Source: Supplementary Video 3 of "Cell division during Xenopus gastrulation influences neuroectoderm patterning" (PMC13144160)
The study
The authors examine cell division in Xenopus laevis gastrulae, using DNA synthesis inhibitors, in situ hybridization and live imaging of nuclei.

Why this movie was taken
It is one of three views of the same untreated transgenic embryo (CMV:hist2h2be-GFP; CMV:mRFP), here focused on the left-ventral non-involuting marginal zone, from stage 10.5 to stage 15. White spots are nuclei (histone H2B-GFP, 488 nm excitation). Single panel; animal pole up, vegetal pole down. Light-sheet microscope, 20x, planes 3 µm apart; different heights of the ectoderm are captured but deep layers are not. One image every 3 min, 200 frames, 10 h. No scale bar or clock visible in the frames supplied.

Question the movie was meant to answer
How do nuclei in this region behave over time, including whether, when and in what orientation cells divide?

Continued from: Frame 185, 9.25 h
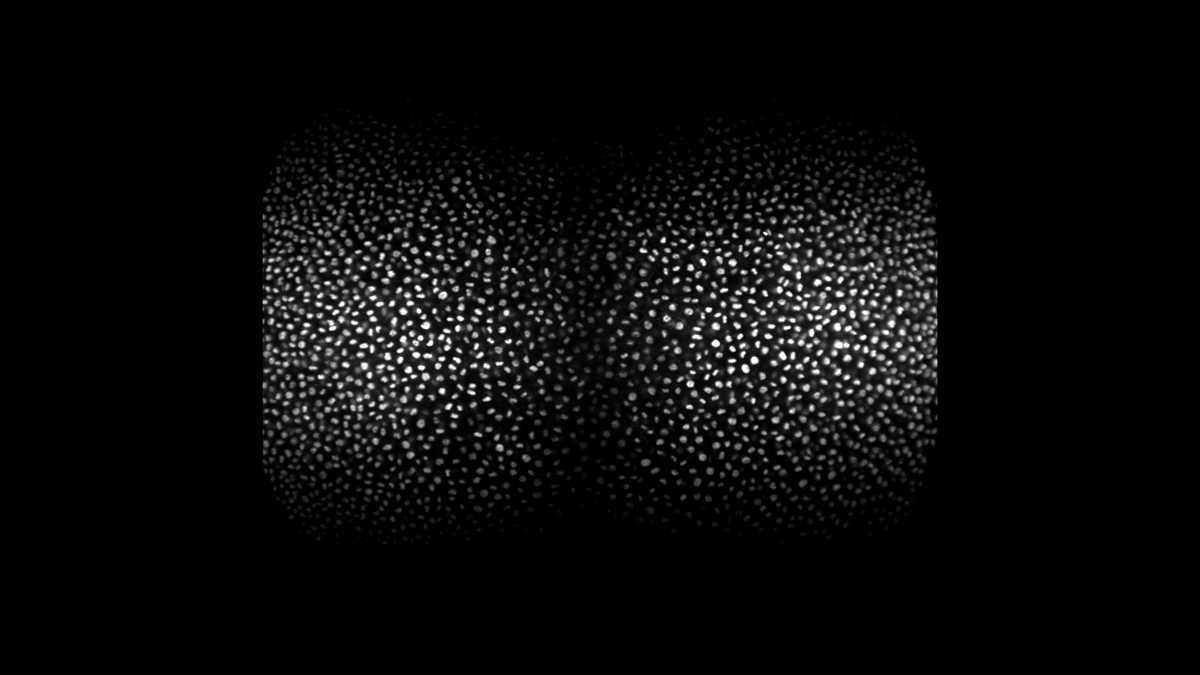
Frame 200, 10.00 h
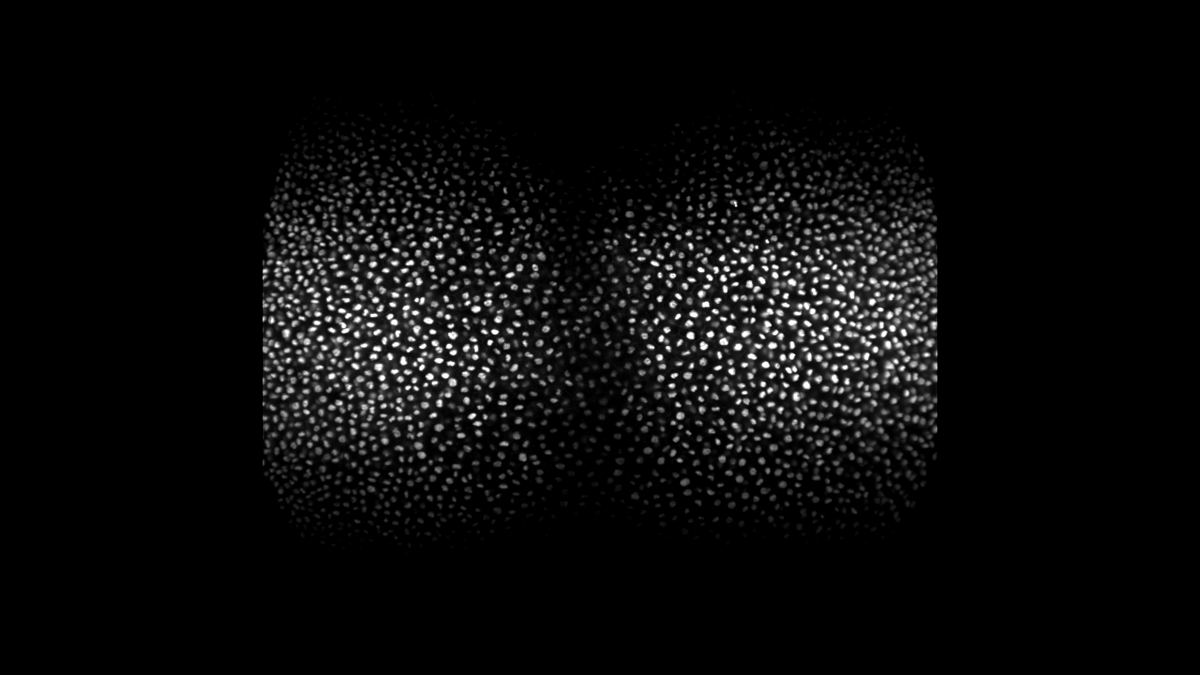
The ectoderm ends the recording, at about stage 15, as a coherent sheet almost entirely in interphase and still sliding sideways. A bright nucleus near the centre of the close-up is probably the same one throughout; it moves about three times as far sideways as vegetally, as before. The opposite ventral flank continues to move the mirror-image way, toward neural folds that are closing in on the midline in the companion dorsal view. Dorsal pulling of epidermis by neurulation therefore explains the sideways motion better than rotation, and this sheet stretches a further 5% or so transversely.

Two narrow, parallel nuclei appear to travel side by side for most of these 45 min. That is too long for anaphase, so they are interphase neighbours, possibly sisters. Candidate divisions amount to less than 1% of nuclei per hour, against about 15% or more in the first two hours, so proliferation here has nearly stopped.

The intense body barely moves until 9.35 h, then drifts animalward and toward the band, against the sheet, until about 9.75 h and stops, turning from transverse to upright. This supports loose debris carried in fluid. A smaller bright speck near it instead moves with the sheet from 9.75 h, so it is probably attached: a dying cell's chromatin or a small mitotic figure.

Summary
This *Xenopus* ectoderm divides steadily while epiboly stretches it, then nearly stops dividing as neurulation draws it dorsally. H2B-GFP shows nuclei turning ragged, condensing into plates that last about 3–9 min, and splitting into two small masses. About 15–20% of visible nuclei divide per hour until about 2 h, 8–10% from 2.7 to 5.5 h, about 5% at 6 h and under 1% after 8.6 h. Nuclear density nearly doubles by about 5–6 h as nuclei shrink, as expected if cells divide without growing. Some large nuclei stay undivided for over 1.5 h and then divide singly at 5.0–6.2 h. Longer cycles fit other work, where the ectoderm's mitotic fraction falls after stage 10.5 (PMC4736028).

Three movements overlap, and neighbours keep their order throughout. Until about 3 h the sheet lengthens along the animal–vegetal axis by roughly 40%, which is epiboly and not rotation. From about 2.7 to 8 h it slides vegetally with little further lengthening while the companion dorsal view moves animalward, which fits the whole embryo tilting about its left–right axis. From about 5.5 h, and mainly after 7.2 h, it moves sideways; the opposite flank moves the mirror-image way, so both are drawn toward the forming neural folds. Other work found such surface ectoderm movement to be passive (PMC9340557).

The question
Whether cells divide is clear (paired masses replace plates at 0.00–0.05 h; single cells are followed into plates at 5.03, 5.28, 5.48 and 6.08 h). When is also clear: division continues through about 5.5 h with only a modest dip near 3 h, then declines. The rates come from automated tracking, which misses some divisions and late on includes some false ones. Orientation is mixed with a modest early bias: before 1.5 h about half of tracked pairs separate within 30° of the animal–vegetal axis, against a third expected by chance. The bias weakens later and is absent near the centre of the view from 1.5 h. Late pairs are too few and uncertain to judge, and plates can tilt before anaphase. Opposed sideways motion in the companion views and the absence of neural folds here support a ventral identity; left rather than right depends on the images not being mirrored.

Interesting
Neighbouring cells divide close together in time more often than chance, most clearly from 1.5 to 5.5 h. I am fairly sure of the clustering, unsure of the cause. Shared ancestry or a local trigger could produce it; lineage tracking would separate relatedness from proximity.

Some large nuclei outlast their dividing neighbours (0.65–1.26 h, 1.36 to about 2.3 h, and up to 5.0–6.2 h). They may have longer cycles or belong to the superficial layer; confidence is moderate. Depth-resolved tracking with a FUCCI-type reporter, or an EdU pulse, would test this.

Division falls to half as dorsal pulling begins (about 5.5–6 h). The two may be unrelated timetables. Embryos with blocked neural plate folding would show whether the epidermis still stops dividing on time.

A persistent, intense, lobed body is not part of this epithelium: it arrives from beyond the animal edge several times faster than nuclei (0.00–0.5 h), is later passed by the sheet, and jumps against it (6.18–6.28 h). I am confident it is loose; its origin is unknown. The mRFP channel and raw z-planes would show whether it lies outside the embryo.

